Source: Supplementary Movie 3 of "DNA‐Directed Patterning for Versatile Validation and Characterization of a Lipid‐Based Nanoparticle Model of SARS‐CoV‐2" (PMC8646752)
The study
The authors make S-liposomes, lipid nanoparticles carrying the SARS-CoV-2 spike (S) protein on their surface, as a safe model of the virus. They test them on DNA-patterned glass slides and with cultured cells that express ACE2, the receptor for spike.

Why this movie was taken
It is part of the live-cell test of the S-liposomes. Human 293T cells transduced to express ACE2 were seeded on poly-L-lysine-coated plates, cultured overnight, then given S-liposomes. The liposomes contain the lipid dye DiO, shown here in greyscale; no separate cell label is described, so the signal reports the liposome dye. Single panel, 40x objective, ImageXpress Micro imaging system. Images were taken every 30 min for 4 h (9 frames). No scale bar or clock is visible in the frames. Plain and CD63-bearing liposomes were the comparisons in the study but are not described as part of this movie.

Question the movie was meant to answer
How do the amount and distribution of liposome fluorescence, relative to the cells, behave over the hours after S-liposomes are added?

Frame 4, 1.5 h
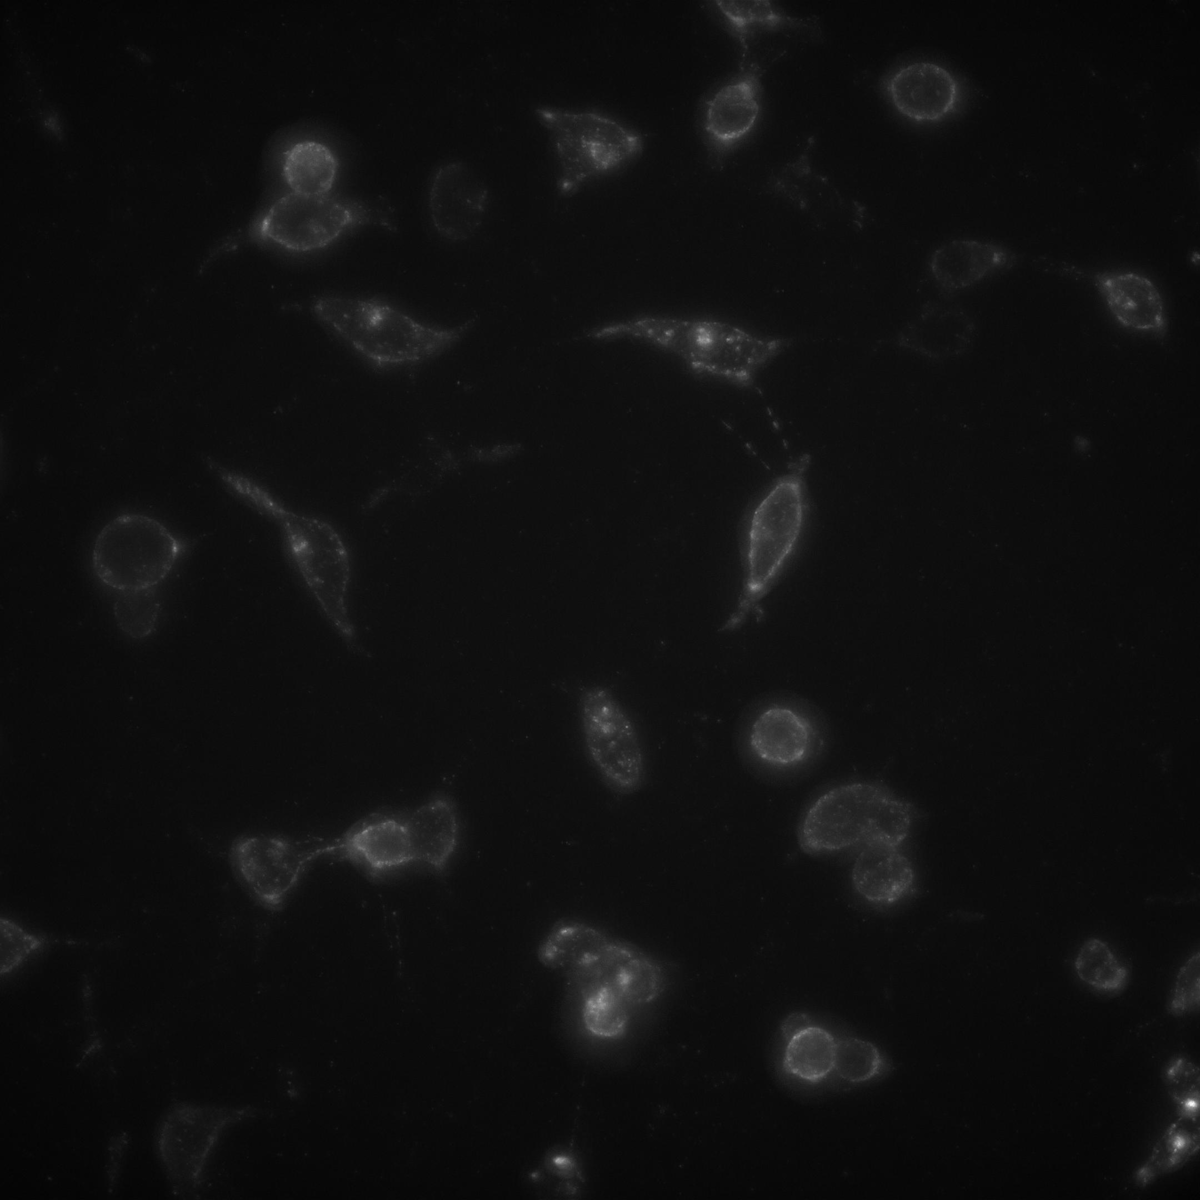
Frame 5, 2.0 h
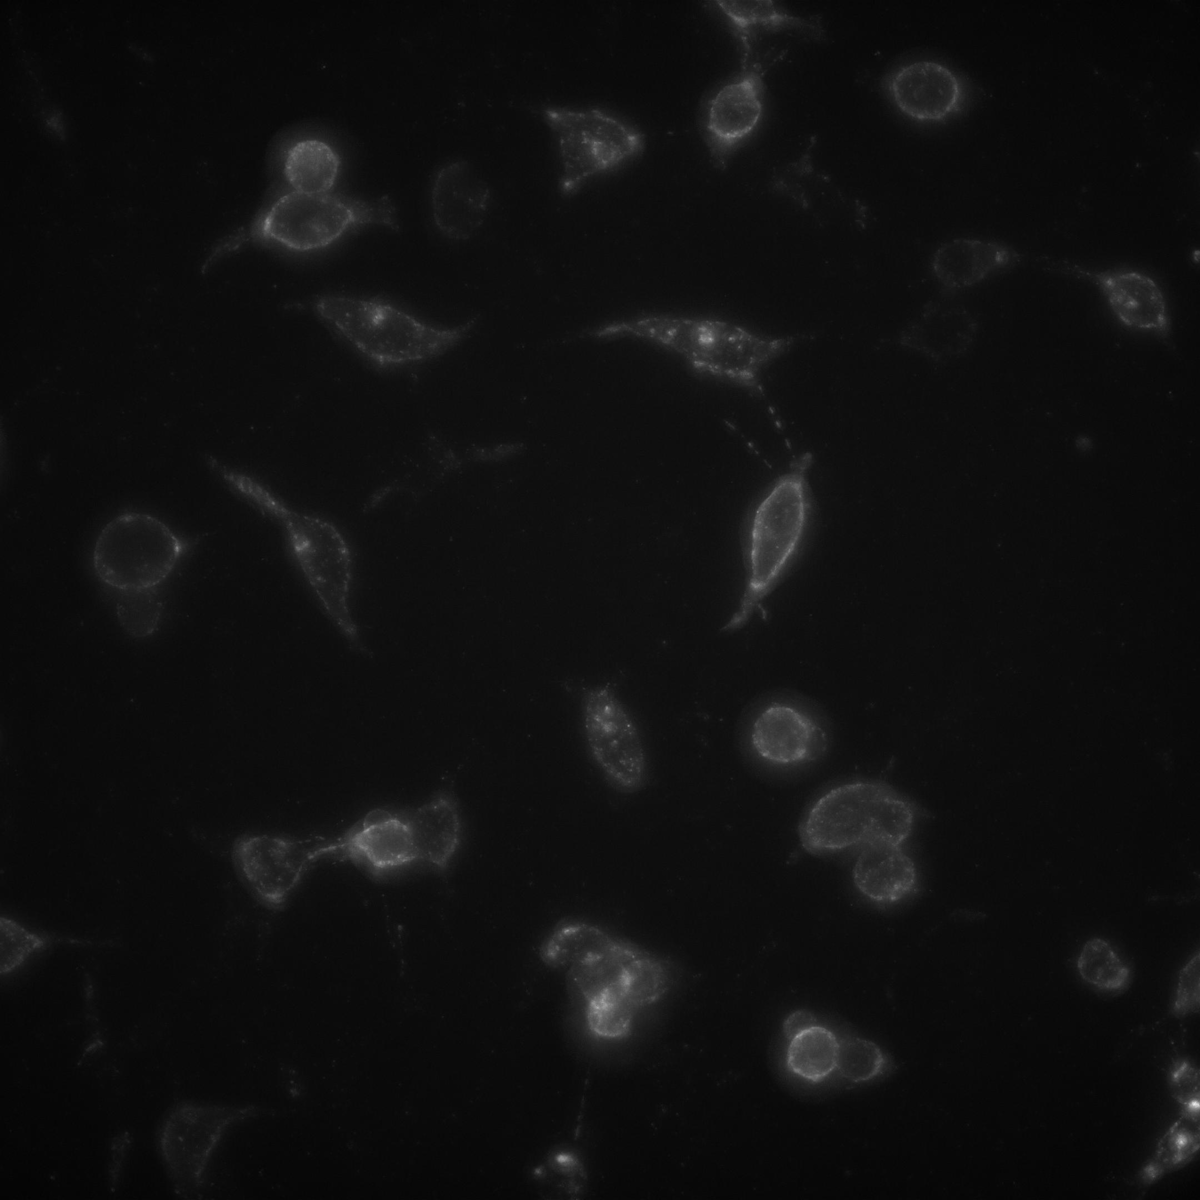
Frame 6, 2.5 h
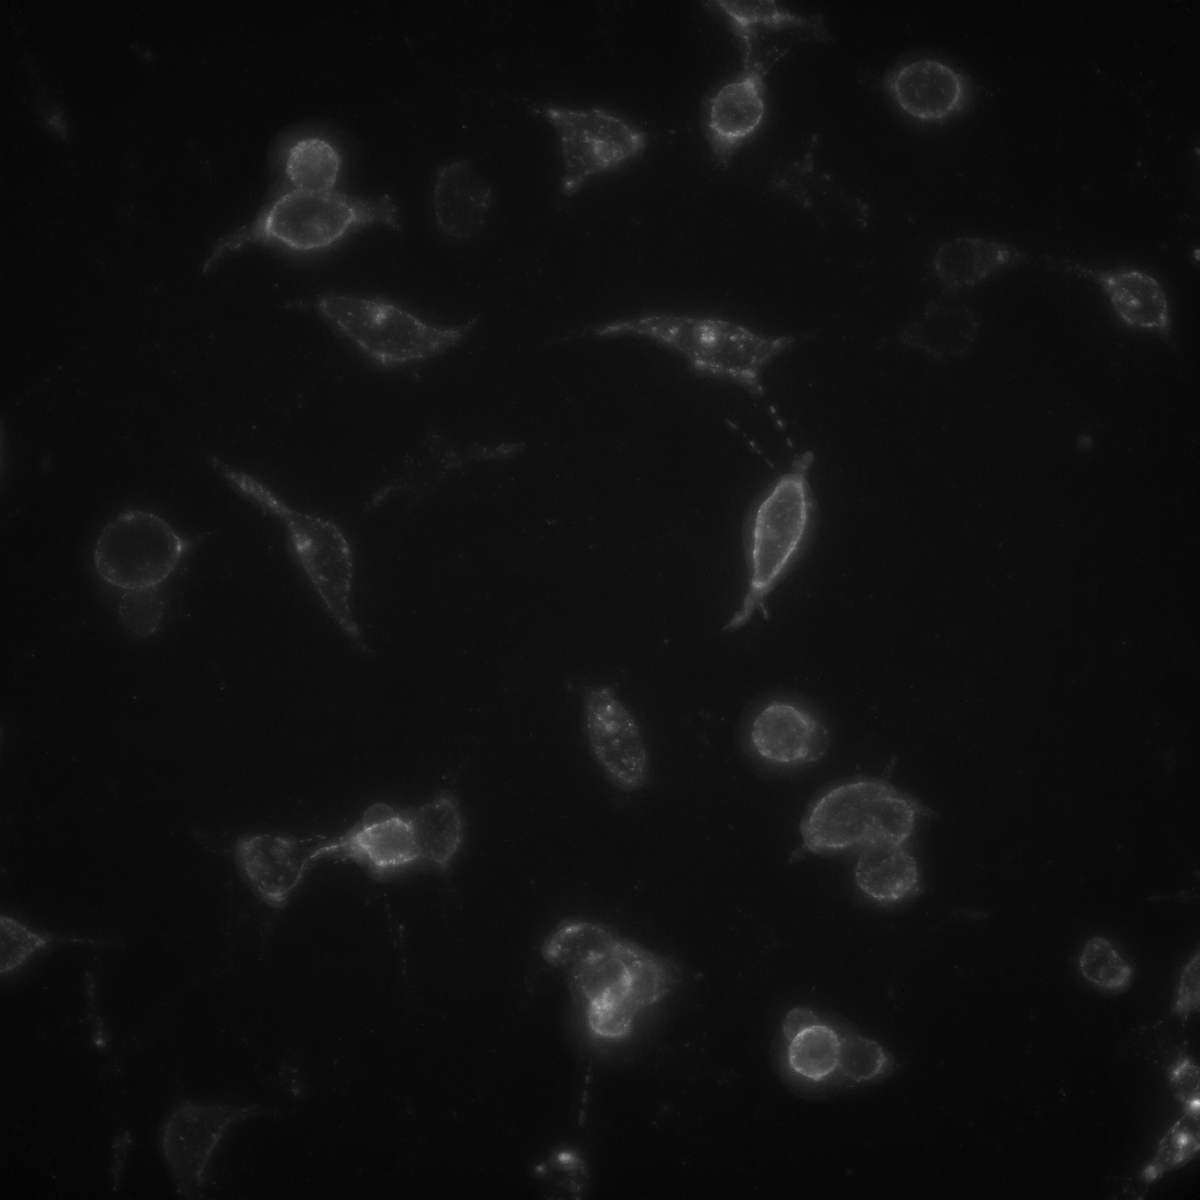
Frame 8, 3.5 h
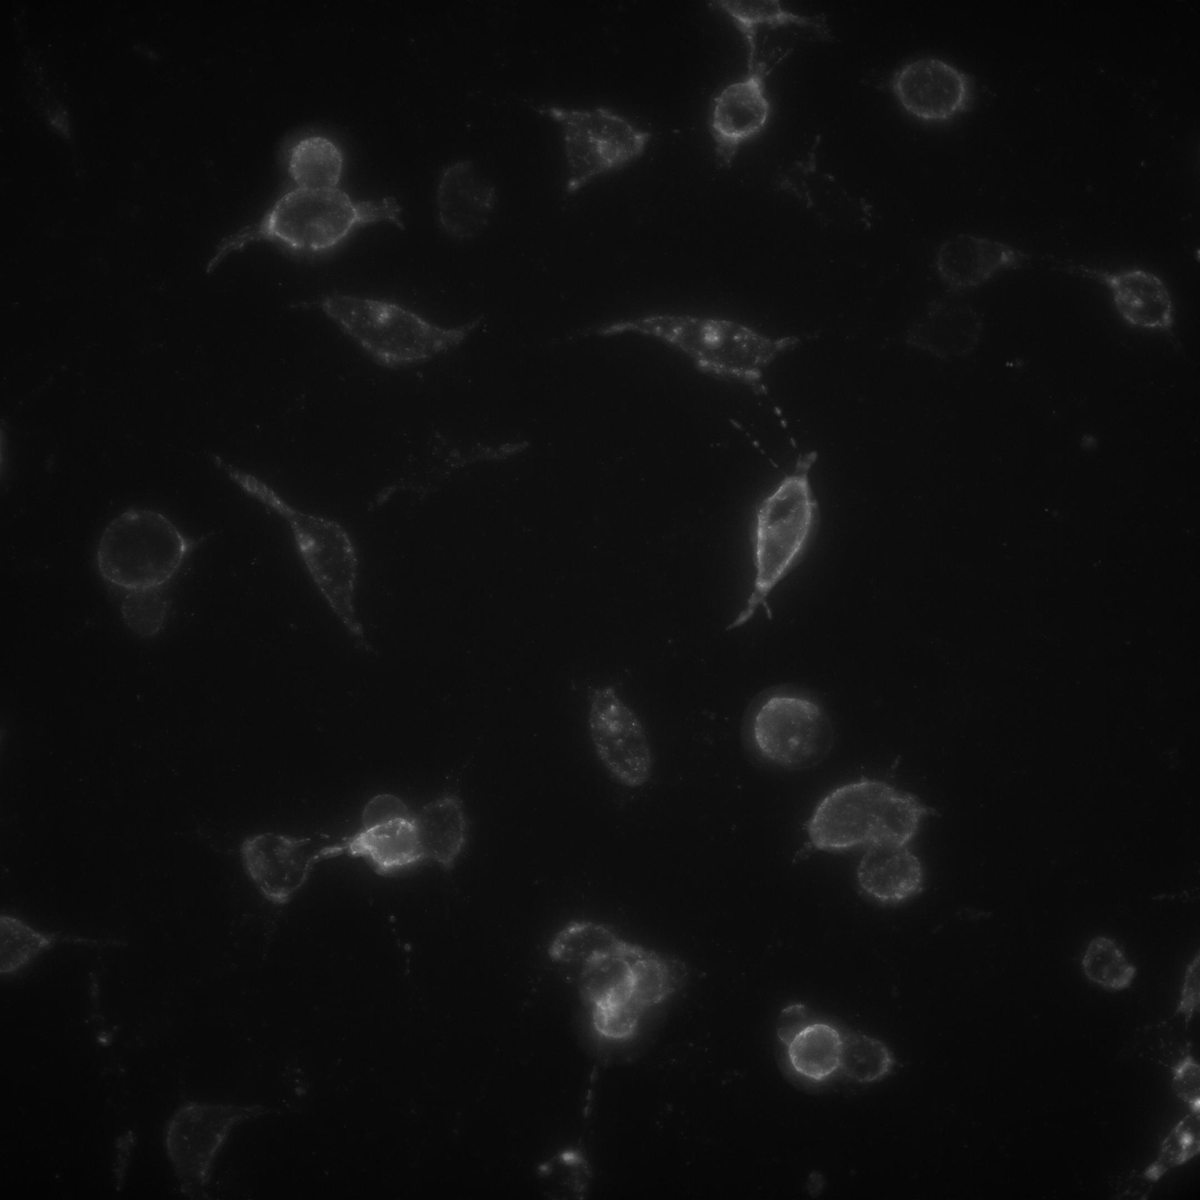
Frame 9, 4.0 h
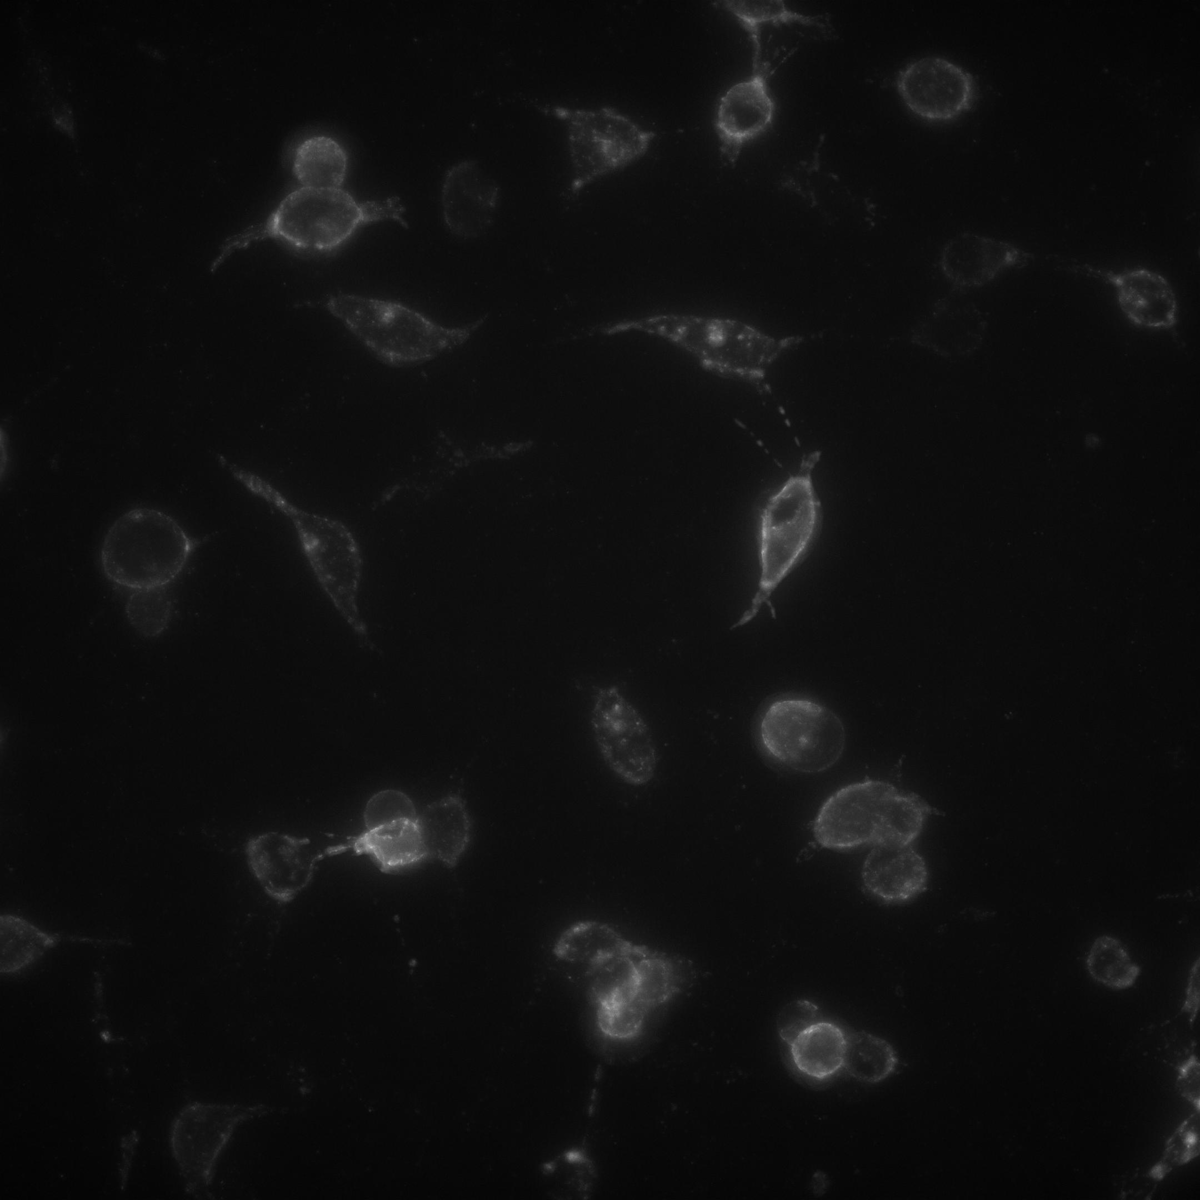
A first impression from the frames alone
Giant smooth membrane domes grow one way for hours and push labelled contents aside. Frames: each dome starts as a faint side bulge by about 2.0 h and is larger in later shown frames. By 4.0 h it is a broad, dim-filled cap with a thin labelled edge, and in the round cell the brighter contents form a crescent on the far side. Known: ordinary blebs expand and retract in about a minute, so growth over hours does not fit a single normal bleb cycle. Inference: membrane has detached from the cortex and filled with fluid, or lipid delivery has added membrane area, or an early oncotic or stress response is under way. A link to spike, ACE2 or liposome dose is not described in the background and is untested here.

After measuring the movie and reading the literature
Dye-edged membrane blisters on three cells
In two movies of human cells given fluorescent spike-bearing liposomes, three cells (among 40 separable objects, some of them clumps of cells) showed one large smooth membrane blister: one grew for two hours, one jumped in size late, and one grew and then brightened at its tip; the cause is untested because no control movie exists.

No untreated, plain-liposome or CD63-liposome movie is available, so a link to spike cannot be tested. Nor can mechanism: actin, viability and fast imaging are missing. What can be seen is modest: three cells in two movies, among 40 segmented objects that sometimes merge several cells, develop a large smooth membrane dome.

The claim of growth over hours holds for one of the two cells named. In the middle cell of the row, a cap appears at 1.5 h. Its radius was 16.4, 17.4, 20.9, 21.8 and 25.8 px from 2.0 to 4.0 h, larger in four of four intervals. A weak fit at 1.5 h was already 16.1 px, so growth before 2.0 h is not shown. Four control outlines grew too, but only 3-7% over the same frames, and control sharpness was nearly flat. The rim stayed near 44 grey levels while the host brightened; it exceeded the interior clearly only in later frames.

The isolated round cell had a small granular bulge from about 1.0-1.5 h, dimmer in profile at 3.0 h. A broad cap with an opposite crescent followed at 3.5-4.0 h, with a distinct outer rim peak only at 4.0 h. That is a late step, and a height or focus change in this tall cell is not fully excluded.

Movie 2 has one comparable dome. It grew from 21.6 to 30.3 px between 1.5 and 3.0 h; then its tip brightened and the circle fit became poor. The cell ended elongated, not burst. Movie 1 is too coarse.

The best reading is a persistent bleb on a stressed or injured cell, known in kind from oncosis. The absence of visible rupture and Movie 2's remodelling count against progressive injury and favour a reversible bleb. Repeated short blebs between frames and a dim neighbouring cell remain possible.

One observation leans towards a liposome effect: the domed objects rank fifth and sixth of 24 and second of 16 in brightness. Merged cells, rounding and a sample of three prevent a dose claim, and at least two brighter objects have no dome.

The paper's text searches, Figure 3 and Figure S4 show no report of domes. The nearest spike-related paper opened describes multiple bubbles on dying HeLa syncytia. What is new is only this setting and size record, so interest is low.

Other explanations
(1) Repeated minute-scale blebs sampled every 30 min: 15%. For: B's late jump and its dimmer bulge at frame 7. Against: A is larger in 4 of 4 intervals and Movie 2's dome in 3 of 3. Needs fast imaging; cannot be run.
(2) Dim neighbouring or overlying cell: 10%. Against: no cap at A in frames 2-3. Not excluded without z-stacks; a third candidate may be this and is not counted.
(3) Focus or height change: 5%. Against for A: controls up only 3-7%, sharpness of static cells nearly flat in frames 5-9. For B it is less secure: its out-of-focus halo looks narrower in frame 9 and the flat controls do not test a tall round cell.
(4) Lipid delivery or spike-ACE2 effect: 8%. For: the three domed objects rank 5th and 6th of 24 and 2nd of 16 in mean brightness, though merging with neighbours and rounding confound this; A's rim is not diluted as area grows about 2.5-fold. Against: at least two of the four brighter main-movie objects show no dome; lateral flow from the host also predicts a constant rim. Needs control wells; cannot be run.
(5) Single-bubble 'bubbling death': about 1%. It was studied after UVC/cold shock and was retarded at 37 C.

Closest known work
Nearest opened: PMC3513597 (passages), oncotic blebs from cytoskeletal disruption and pressure. Same: detached, inflated membrane. Differs: defined ATP-depletion or oxidative stress, images at 5 and 25 min.
PMC8384103 (passage): multiple membrane bubbles on spike/ACE2 syncytia, tending to rupture at 12 h. Same: spike-ACE2 setting. Differs: HeLa cell fusion and pyroptosis, not liposomes on 293T.
PMC4480731 (passages): one bubble per cell after UVC/cold shock. Differs: nuclear gas, cells soon dead.
Not opened (search listings only): PMC4632591 and PMC7817837, bleb expansion and retraction with cortex reassembly; PMC8253594, one large leader bleb in confined melanoma cells; PMC3443220, receptor-driven blebbing in HEK293.
Left as new: only the setting and half-hourly size record of three domes. Ten title/abstract searches returned no listing of domes caused by spike liposomes; this is a limited search.

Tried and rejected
Circle fits to dome B were unstable and replaced by axial profiles. Movie 2's dome: frame 3 fit failed, frames 8-9 poor. Sharpness fell in frames 2-4 (oval 0.156 to 0.119) while brightness rose, so those frames were not used for growth. Brightness ranking as a dose test leans towards domes on bright objects but merges touching cells and has only three domes, so no dose claim is made. A third main-movie candidate and an outline in a crowded cluster are ambiguous and uncounted. 'Other equally bright objects lack domes' was narrowed: of the four brighter objects, two hold those ambiguous candidates.

